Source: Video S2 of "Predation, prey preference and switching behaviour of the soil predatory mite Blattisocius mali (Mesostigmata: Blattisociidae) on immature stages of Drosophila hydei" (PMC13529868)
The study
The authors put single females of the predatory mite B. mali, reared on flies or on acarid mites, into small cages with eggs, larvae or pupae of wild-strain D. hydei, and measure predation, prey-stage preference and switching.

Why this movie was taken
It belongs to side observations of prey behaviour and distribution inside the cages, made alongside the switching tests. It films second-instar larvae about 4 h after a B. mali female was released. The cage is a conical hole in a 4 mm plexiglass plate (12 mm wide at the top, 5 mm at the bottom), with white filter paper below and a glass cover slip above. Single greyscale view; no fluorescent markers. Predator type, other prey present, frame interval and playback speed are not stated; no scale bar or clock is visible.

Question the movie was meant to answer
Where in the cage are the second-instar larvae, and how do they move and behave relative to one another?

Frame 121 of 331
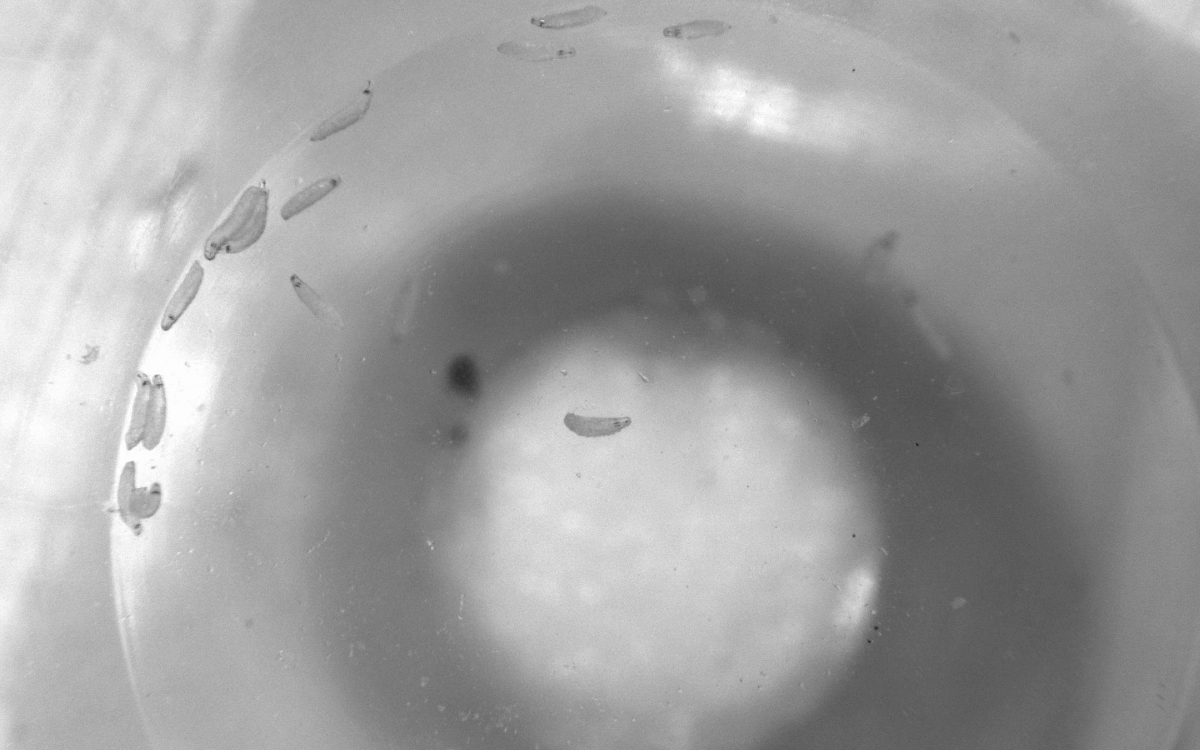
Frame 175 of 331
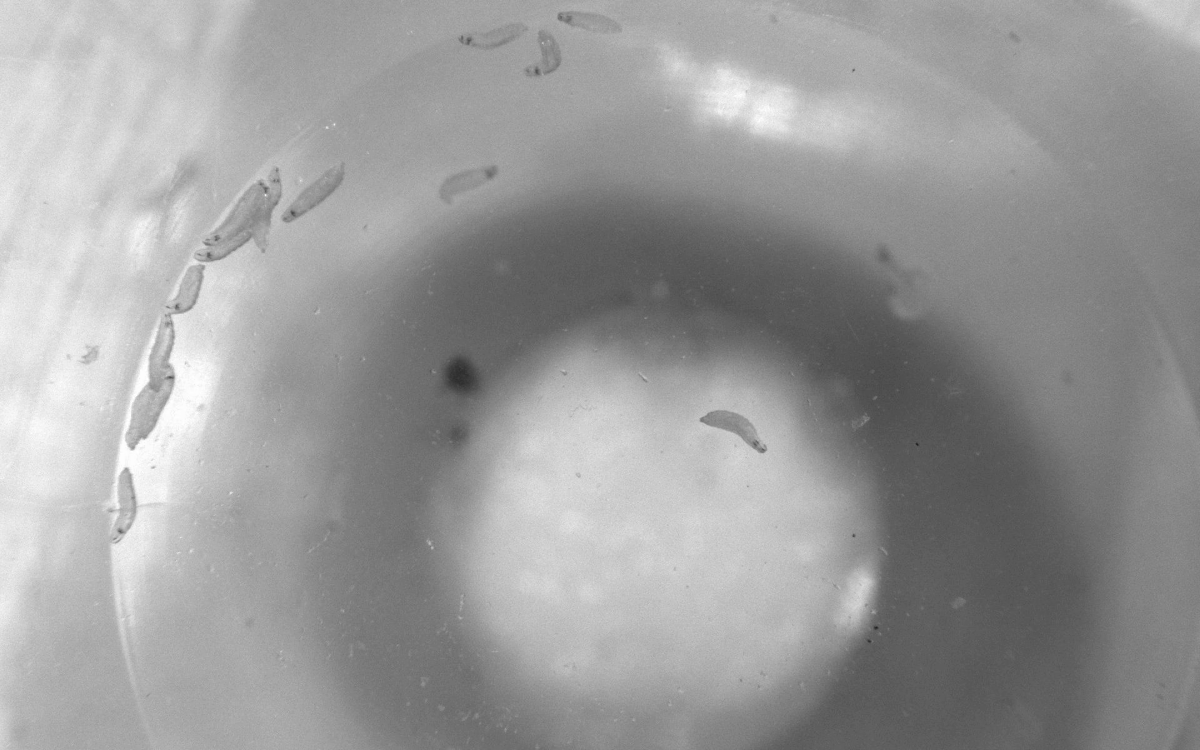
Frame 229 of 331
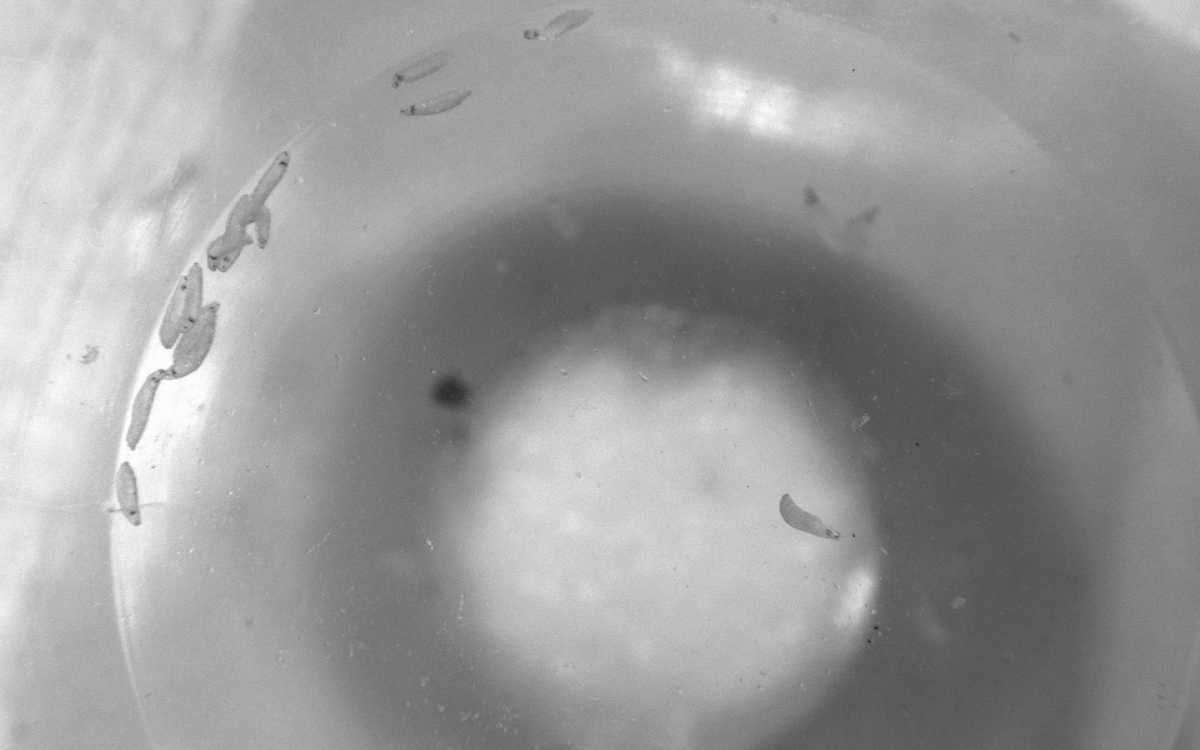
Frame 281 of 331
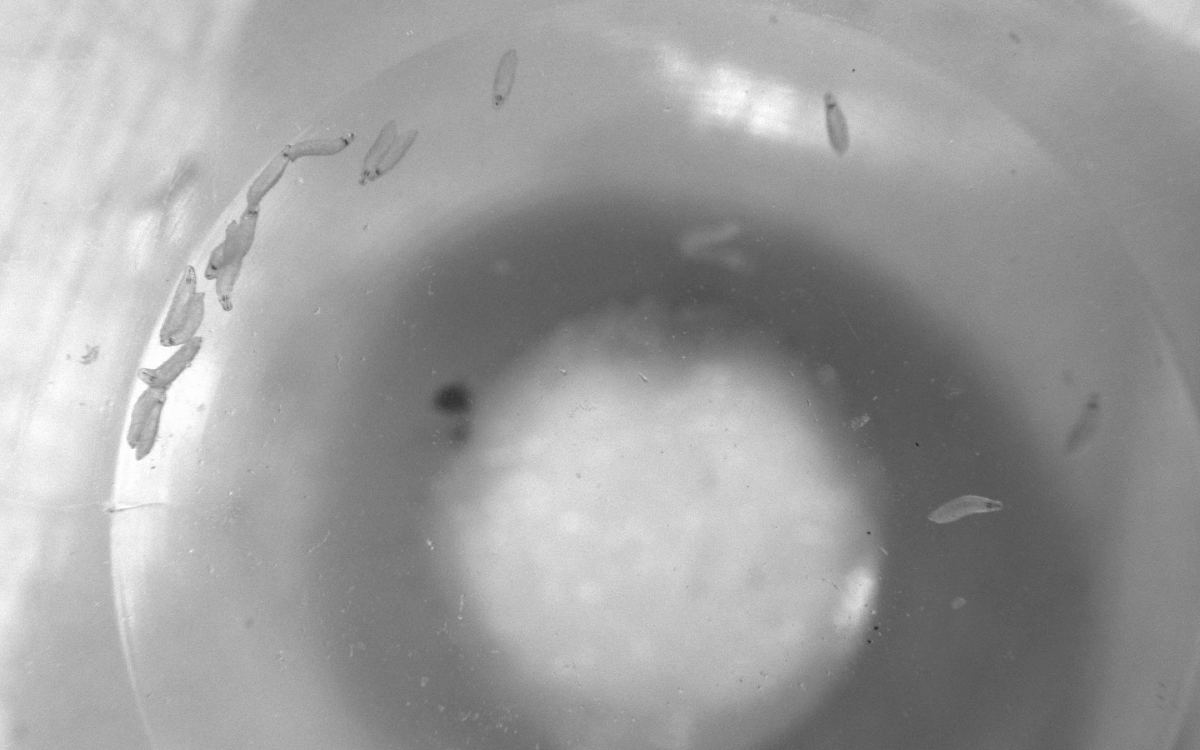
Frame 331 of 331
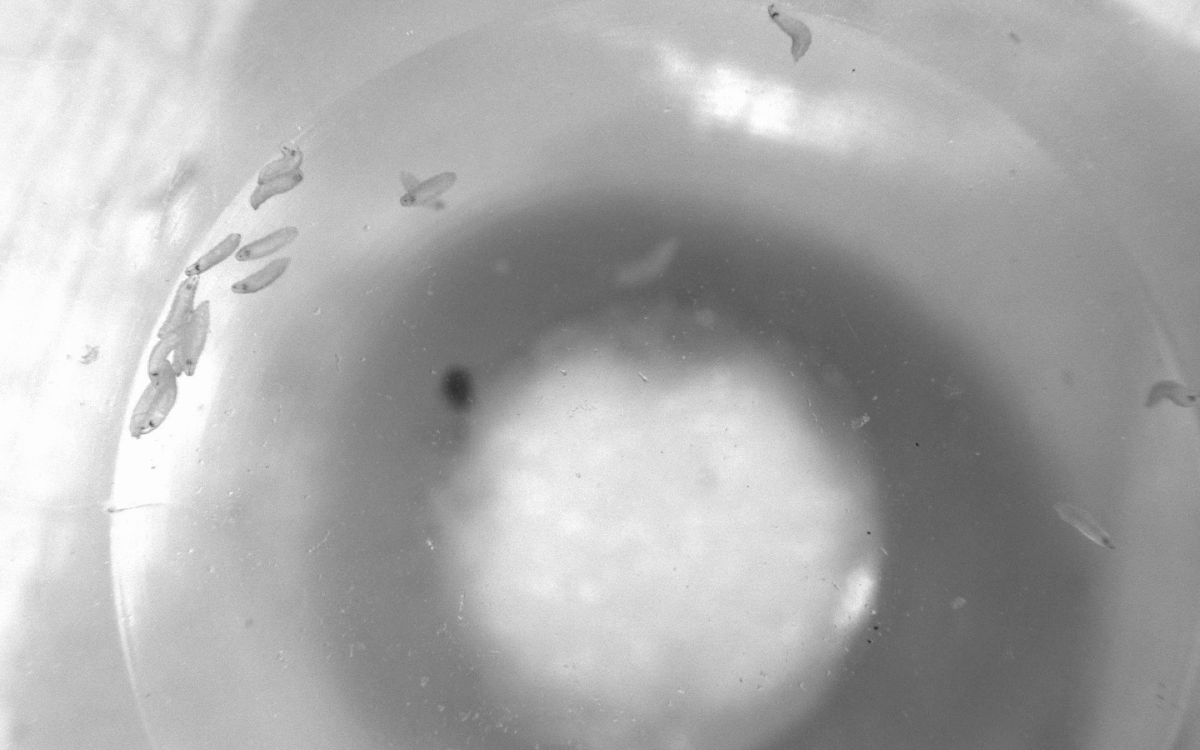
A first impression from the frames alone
A pair of larvae stays side by side while travelling to the group. Two larvae come alongside each other near frames 208-227 and can still be paired at frame 331, after moving together to the edge of the aggregation. At about frames 246-255 one curls around the other, yet they resume near-parallel headings. They remain close in frames 265-331, although the gap opens slightly at the end. They are off the rim edge for much of this journey, so shared edge-following explains it less well than it explains the head-to-tail file. This qualifies the summary's view that following is brief. Inference: contact, a shared trail or a common external cue may coordinate them.

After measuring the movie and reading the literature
Two fly larvae crawl side by side briefly
In one of five meetings noticed in this movie, two young fruit-fly larvae went on to crawl side by side and partly touching to the edge of the main group, but a larva crawling alone nearby took a similar course, so it is untested whether the two were steering by each other.

The tests needed to show that these larvae steer by each other cannot be run on this movie, and the nearest substitute gave a mixed answer. One of five resolved meetings led to long side-by-side travel; one gave a brief parallel spell, and three ended with the larvae parting or passing. What follows concerns that one pair.

What is seen is real. The two meet head-on at about frame 109. The inner larva passes the other, sweeps its head to its partner's rear, turns round over some 65 frames and comes alongside. From 216 to 240 they are nearly parallel but 38-56 px apart, about a body length or less, with the outer one hugging the rim. At 246-258 the inner larva bends its front end back and touches its partner's flank; it does not curl around it. They then lie close together off the rim: midpoints 7-15 px apart at 282-300, headings within 9 degrees from 288, one merged outline at 269-328. The gap reopens to 30 px by frame 330, at the edge of the main group.

What causes this is untested. A third larva, alone and about 150 px away, also turned off the rim and took a similar heading and speed. Moving its track to the inner larva's position gives a stand-in without interaction. Started at frame 228, the stand-in stays as close to the outer larva as the real partner did, 26 against 28.5 px. Started at 252 or later it drifts away while the real partner stays, for example 59 against 18.5 px from frame 264. So a shared course may explain the first part and the direction; the later closeness fits it less well. This rests on one lone larva. The inner larva's heading also matches its partner's best about 18 frames later, but that is one autocorrelated track.

None of the other three movies shows a clear travelling pair in the frames sampled, and none is a second recording of second instars.

The source already says clustered second instars lie close side by side and move in the same or opposite direction, and it counts two larvae within a body length as an aggregation. Published collisions of D. melanogaster larvae show sampling and turning after contact. What is left as new is one tracked example.

I read it as an ordinary brief contact association, about 45% likely, with a shared cue plus chance nearly as likely at 40%. Deciding needs many meetings on a clean, level, edge-free surface, compared with superimposed lone larvae.

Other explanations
1. Shared external or geometric cue plus chance closeness, about 40%. For: C's course, and the stand-in from frame 228. Against: B's reversal, its bend into A's flank, and the stand-in from 252 onward.

2. Passive adhesion by a moisture film as sole cause, about 10%. For: the source says clustered L2 were 'adhering to each other longitudinally'. Against: B crawled to A from about a body length away; the gap reopens after 306 without a visible struggle.

3. Trail following, about 5%. For: B is behind A until about 222. Against: B runs beside A's path, further from the rim, and ends ahead of A.

4. Shared edge-following: possible for A until about 252; cannot explain 264-330.

5. Identity swap or drift: not seen.

COUNT OF MEETINGS: five resolved. One (A-B) leads to long parallel travel. One, on the right and blurred, meets head-on at about 123-129, stays in contact to about 225, but is parallel only at about 195-219 before splitting. Three do not pair: two meet head-on and slide past at about 65-90; two more do so at about 265-310; a larva leaving the group touches A and B at 286-298 and carries on. A sixth meeting, at 322-331, is cut off by the end of the movie.

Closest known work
NEAREST: PMC13529868 (source, opened): same L2 larvae, side by side and moving the same way. What is left as new is only one tracked example: head-on meeting, reversal, about 60 frames partly in contact.

PMC4980675 (opened): over 1,400 collisions of D. melanogaster L3 on agar. Contact triggers a 1-2 s sampling pause, then usually reorientation. Same: contact is followed by turning. Differs: no lasting parallel travel in the passages read.

PMC3989340 (opened): D. melanogaster pairs spend 40-50% of time within 5 mm until 70 h after hatching. Same: young larvae stay close. Differs: on food, no headings.

PMC12857689 (opened): without food, D. melanogaster groups disperse and spend less time in encounters than superimposed lone larvae; this points the other way.

PMC5809460 (opened): blowfly larvae prefer ground marked by other larvae. Same: possible trail cue. Differs: choice tests.

PMC4270068 (abstract only): larval fatty acids attract larvae.

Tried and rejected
Claim dropped: that pairs carry larvae to larger groups (one pair only).

Claim narrowed: the right-hand pair was first counted as a full second case; finer sampling shows it is parallel for only about 24 frames.

Time-shifted tracks: median separation 35 px at zero shift, 41 at +12, 56 at +24, 123 at +60. Any two larvae sharing a course at the same time would give this, so it is not proof of coupling.

Lone-larva stand-in: mixed result, dependent on start frame.

Automatic tracking of A and B failed where the blobs merged, hence hand annotation.

Frame rate is not given. S3 is described as one minute and has 716 frames, about 12 frames/s; if S2 matches (inference), contact lasted about 5 s.

Eight literature searches found no report of a travelling pair, in openly licensed papers only.

